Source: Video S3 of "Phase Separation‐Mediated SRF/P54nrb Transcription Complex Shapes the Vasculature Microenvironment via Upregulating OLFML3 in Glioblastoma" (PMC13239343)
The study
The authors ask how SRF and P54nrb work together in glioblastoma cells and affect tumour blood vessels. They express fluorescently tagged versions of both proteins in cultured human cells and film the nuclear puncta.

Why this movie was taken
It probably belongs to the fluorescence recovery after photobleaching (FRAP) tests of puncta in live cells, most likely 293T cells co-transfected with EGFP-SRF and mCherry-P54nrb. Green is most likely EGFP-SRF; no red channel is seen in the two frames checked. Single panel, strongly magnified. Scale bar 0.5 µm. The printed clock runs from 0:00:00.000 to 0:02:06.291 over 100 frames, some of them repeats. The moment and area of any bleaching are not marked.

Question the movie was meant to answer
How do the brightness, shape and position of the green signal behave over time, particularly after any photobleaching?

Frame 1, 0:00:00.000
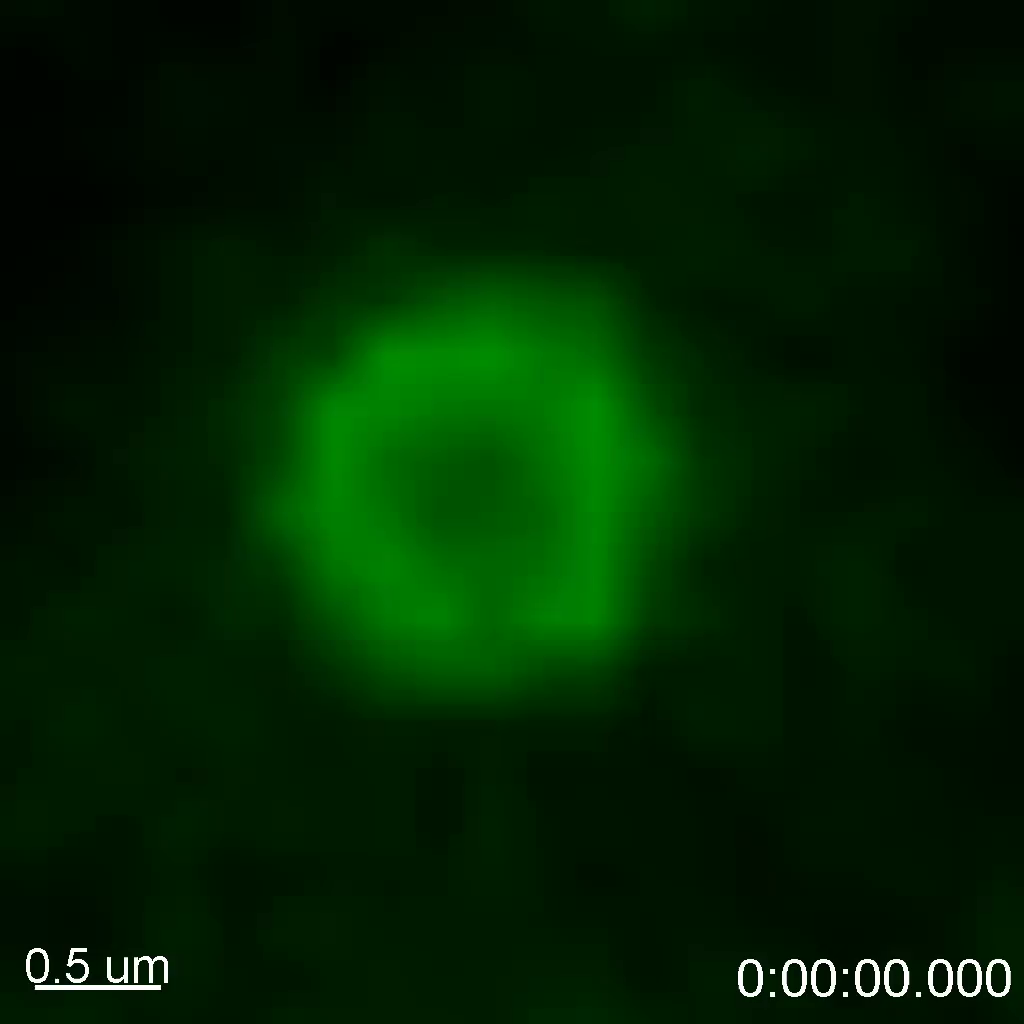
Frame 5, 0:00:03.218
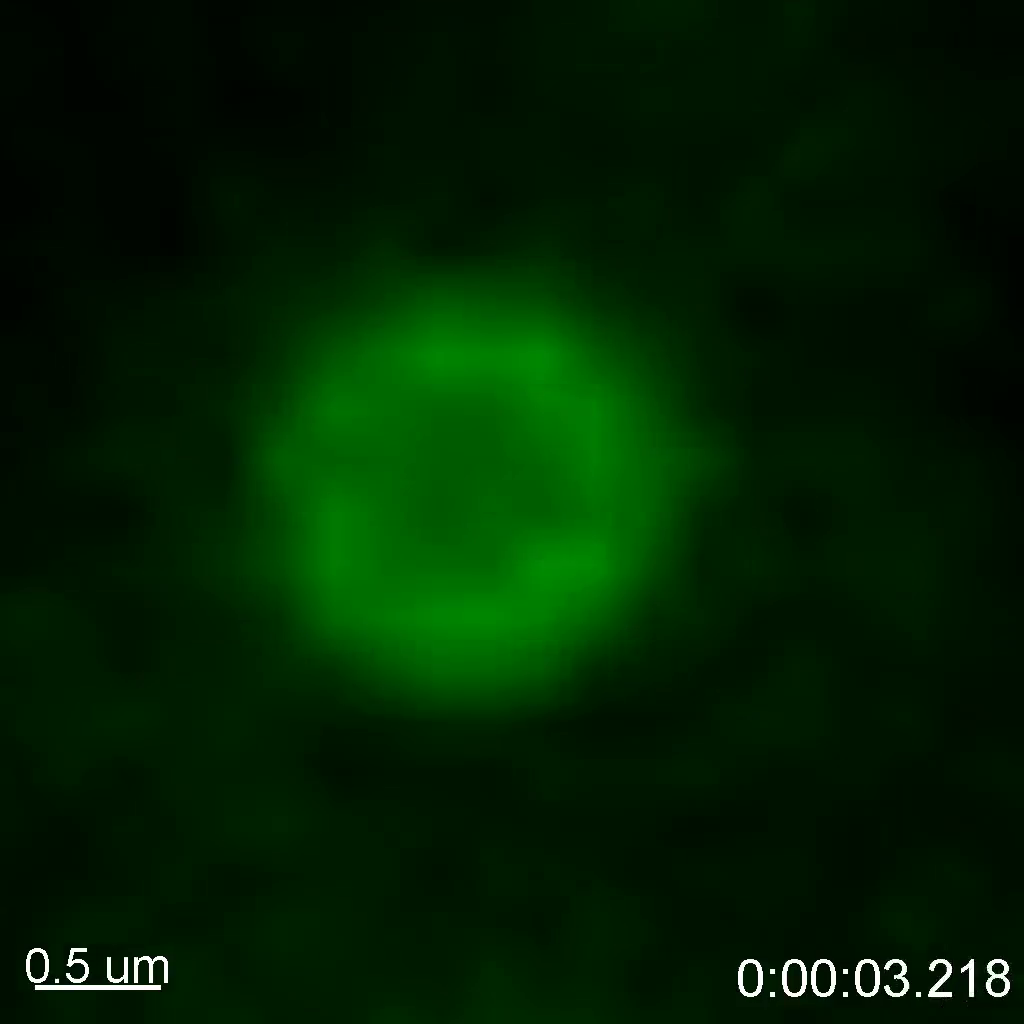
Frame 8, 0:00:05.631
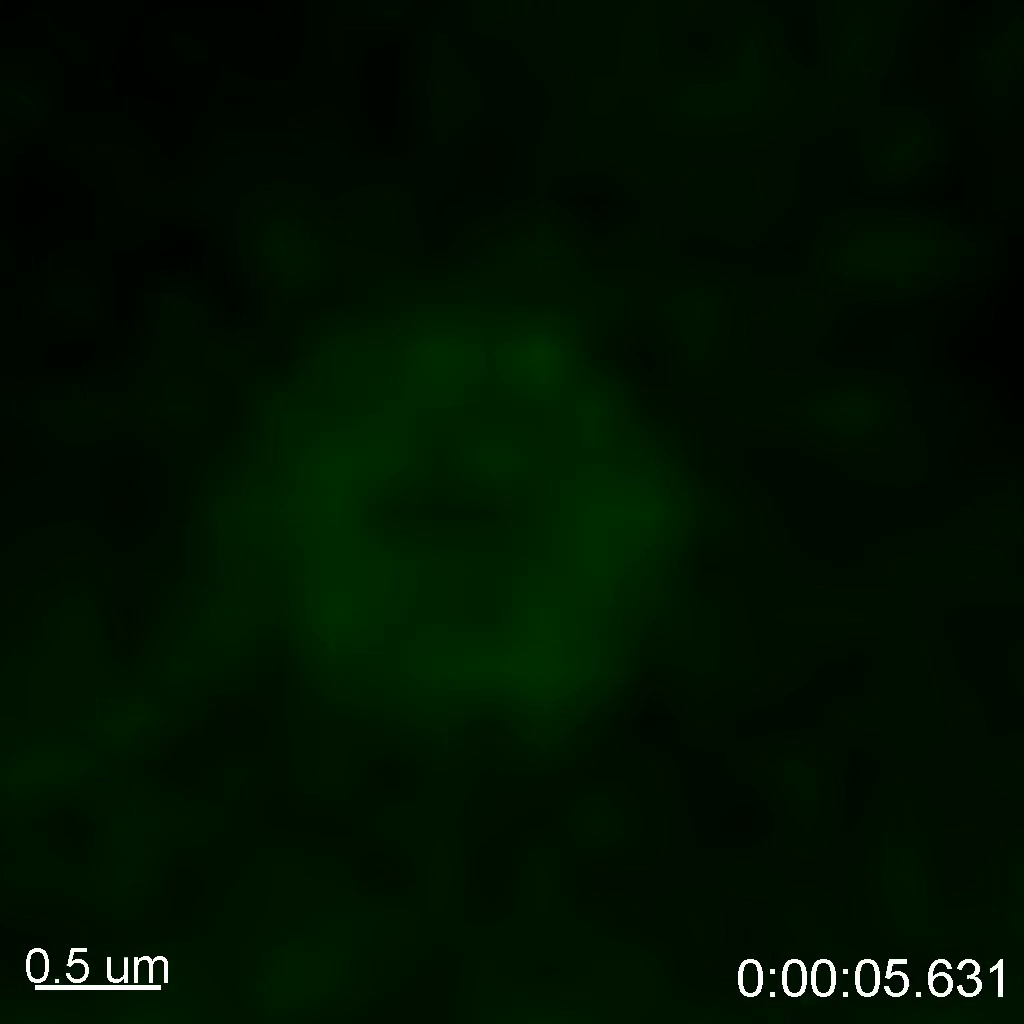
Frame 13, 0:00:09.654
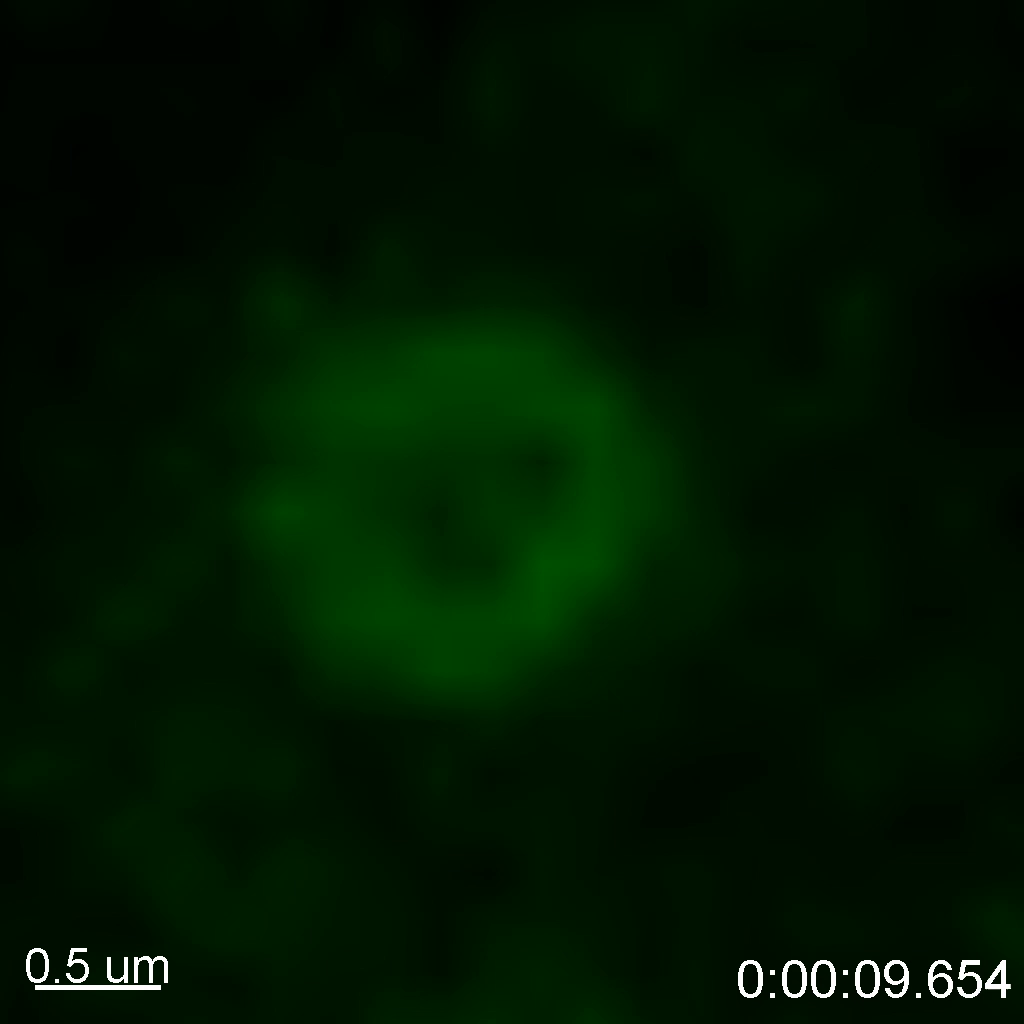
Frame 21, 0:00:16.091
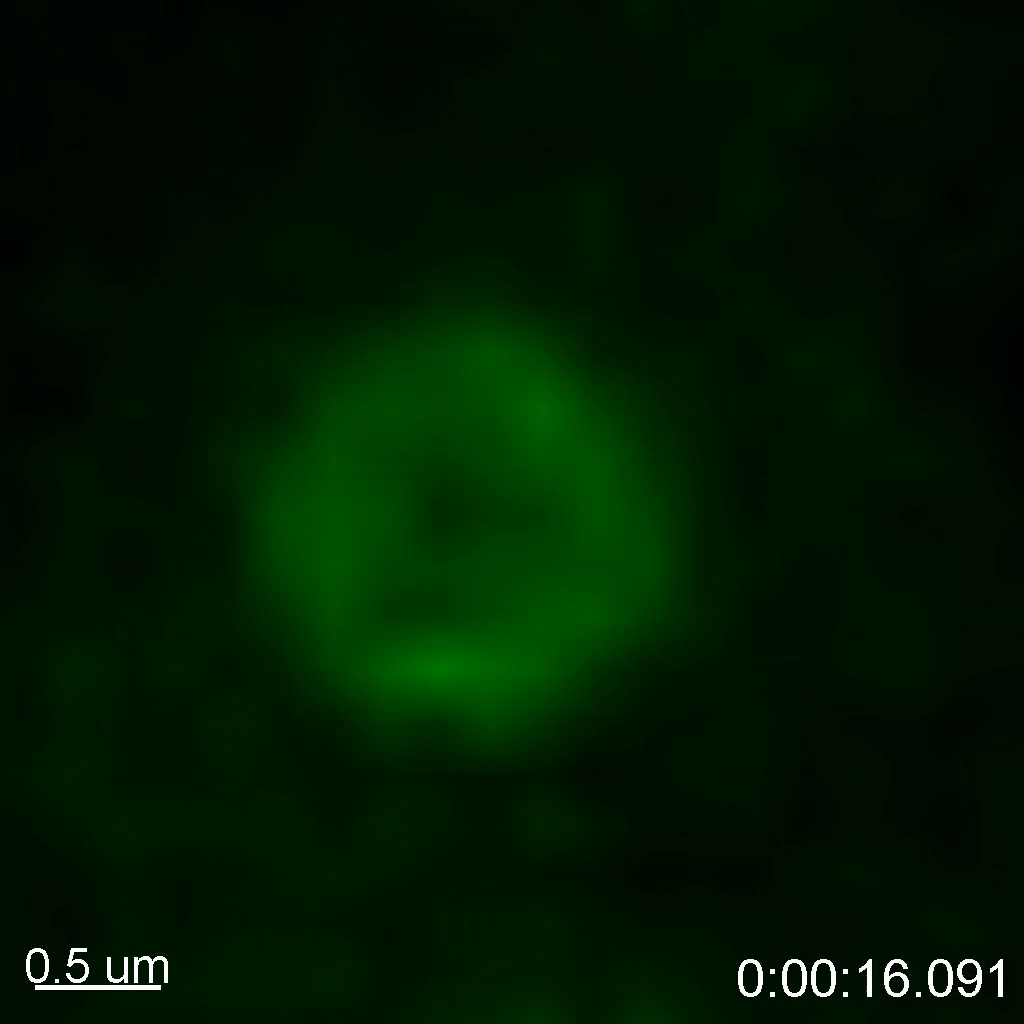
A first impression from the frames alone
SRF forms a lasting hollow-looking shell that was there before the bleach and re-forms after it. Seen: a ring with a dimmer core is present before the pulse, is faintly visible just after it, and is rebuilt with the core still dim until about 77 s. The background speaks only of puncta, not of a layered body. Known: paraspeckles are layered, with NONO/P54nrb inside and other components at the surface; PML bodies can be shells; overexpressed proteins can form hollow condensates. Inference: SRF may coat a core rich in P54nrb, RNA or another component, or the body may be a hollow condensate. A less obvious option is that SRF is also in the core but its EGFP is dimmed there, by energy transfer to mCherry-P54nrb if that is co-expressed, or by crowding. In that case the ring would map partner proximity rather than SRF absence.

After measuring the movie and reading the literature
One glowing SRF droplet has a dim core
In one filmed nuclear droplet of the tagged gene regulator SRF, the rim is brighter than the middle both before bleaching and for about 70 seconds after it, and both parts refill at similar speed, but no other droplet in the paper's movies measurably shows this.

First, what could not be tested: there is no z-stack, second colour or raw data for this body, so whether the ring is a real shell, and what causes it, is open.

What is seen is one droplet, brighter round the edge than in the middle. This holds in 61 of 61 distinct images up to frame 98, with a core at 0.48-0.84 of the ring and typically about 0.65. It precedes the bleach, is faintly left just after it and lasts to about 78 s. The rendered movie is not clipped.

'Hollow' goes too far. In a model a uniform sphere gives no ring, whereas a core at about a quarter to a half of the shell's density fits, if the assumed blur is right. Core and rim recover to the same extent, with time constants of 11.0 ± 1.6 and 9.1 ± 0.35 s. The pattern is therefore not the trace of slow inward diffusion, and the layer is not a rigid crust; light blurred from the rim may supply part of the core's recovery.

The other movies speak against a general claim. In the SRF motion movie 0 of 9 tracked bodies has a dim centre, and in the two-colour movie averaged profiles show no rim; red and green have nearly the same shape. The same measurement does find the main ring when shrunk and made noisy. But the only body of similar size is free of heavy central clipping in just 3 of 100 frames, so this negative is weak for large bodies. P54nrb in its own movie has a rim only briefly after bleaching, then looks filled.

One body in the two-colour movie loses its mCherry to bleaching. Its green signal moves from 150-169 to 173 and keeps rising as red returns. This neither shows nor excludes energy transfer, and that body had no stable ring.

In frames 99-100 the main body is smaller and filled. A focus shift gives that shape but predicts dimming, whereas the signal rose; the clock then jumps 47 s. Refocus, changed settings or collapse cannot be separated.

Figure 5D of the paper already prints the ring, but the passages read discuss only recovery. Supplement text adds nothing; supplementary images were not viewed. The nearest opened paper, PMC11465050, reports hollow nuclear condensates of poly-PR that barely recover. What is left as new is one recovering, dim-centred EGFP-SRF droplet, in tagged and expressed protein, not repeated. A two-colour z-stack with raw data would settle it.

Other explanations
1. Optical, detector or processing ring: about 20%. For: no ring in other bodies; raw data and rendering steps unavailable. Against: ratio stays within 0.57-0.70 (group means) over a four-fold brightness change.
2. EGFP present but dimmed in the core (FRET to mCherry-P54nrb, or crowding): about 12%. Partial test in one s002 body where mCherry is bleached: red about 210 to 29; mean green 150-169 before, 173 in the first image after, 188-209 later. That is a slight rise consistent with weak dequenching, but it continues as mCherry returns and the pixels are partly clipped, so it is inconclusive. That body had no stable ring before or after. It is not known whether mCherry-P54nrb is present in the main-movie cell.
3. SRF coating a pre-existing structure (PML body, nucleolar material, Hsp70-rich core): about 10%. No marker; untestable here.
4. Ring left by bleaching or slow inward diffusion: <3%; the ring precedes the bleach. P54nrb does show such a passing rim: frame 24 reads 63-102 inside and 134 near the edge, and later frames are filled.
5. Focus explains the end only in part: a cut near the pole of a shell looks smaller and filled, but should be dimmer (model), whereas the ring/peak signal rose from 81 to 118 at frame 99. Refocus, changed acquisition or collapse remain open.

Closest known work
Nearest opened: PMC11465050, light-induced poly-PR forms hollow-centre nuclear condensates (~250 nm, >500 nm after RNA depletion), and it mentions TDP-43 anisosomes, CREST and DDX3X hollow condensates. Same: hollow-looking nuclear condensates in cultured cells. Different: another protein, smaller, confirmed by super-resolution, low recovery after bleaching, whereas this body recovers about three quarters of the bleached signal. Left as new: only that one EGFP-SRF body looks this way and exchanges.
PMC9090491 (opened in passages): SRF clusters by single-molecule tracking; no shell found in passages read.
Abstract only: PMC12688062, TDP-43 multiphase condensates with Hsp70 core; PMC12009431, hollow TFG condensate; PMC13001306, simulated layered protein-RNA condensates; PMC13223733, SRSF5 at the paraspeckle shell.

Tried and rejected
Clipping of the rendered movie: rejected. Bleach as cause: rejected. Different core and shell kinetics: not found. Repeat in s006 and s002: not found. Positive control: the main ring resampled to s006 pixels at 1.6, 1.36 and 1.25 µm with noise still shows the dip, also with moderate clipping. Limits of that negative: the only s006 body near 1.6 µm is free of heavy central clipping in 3 of 100 frames, and another large one in 2; stronger clipping than simulated, or out-of-focus bodies, could hide a ring. FRET test in one s002 body: inconclusive. Searches for a hollow or shell-like SRF body: none found, within open-access titles and abstracts only.

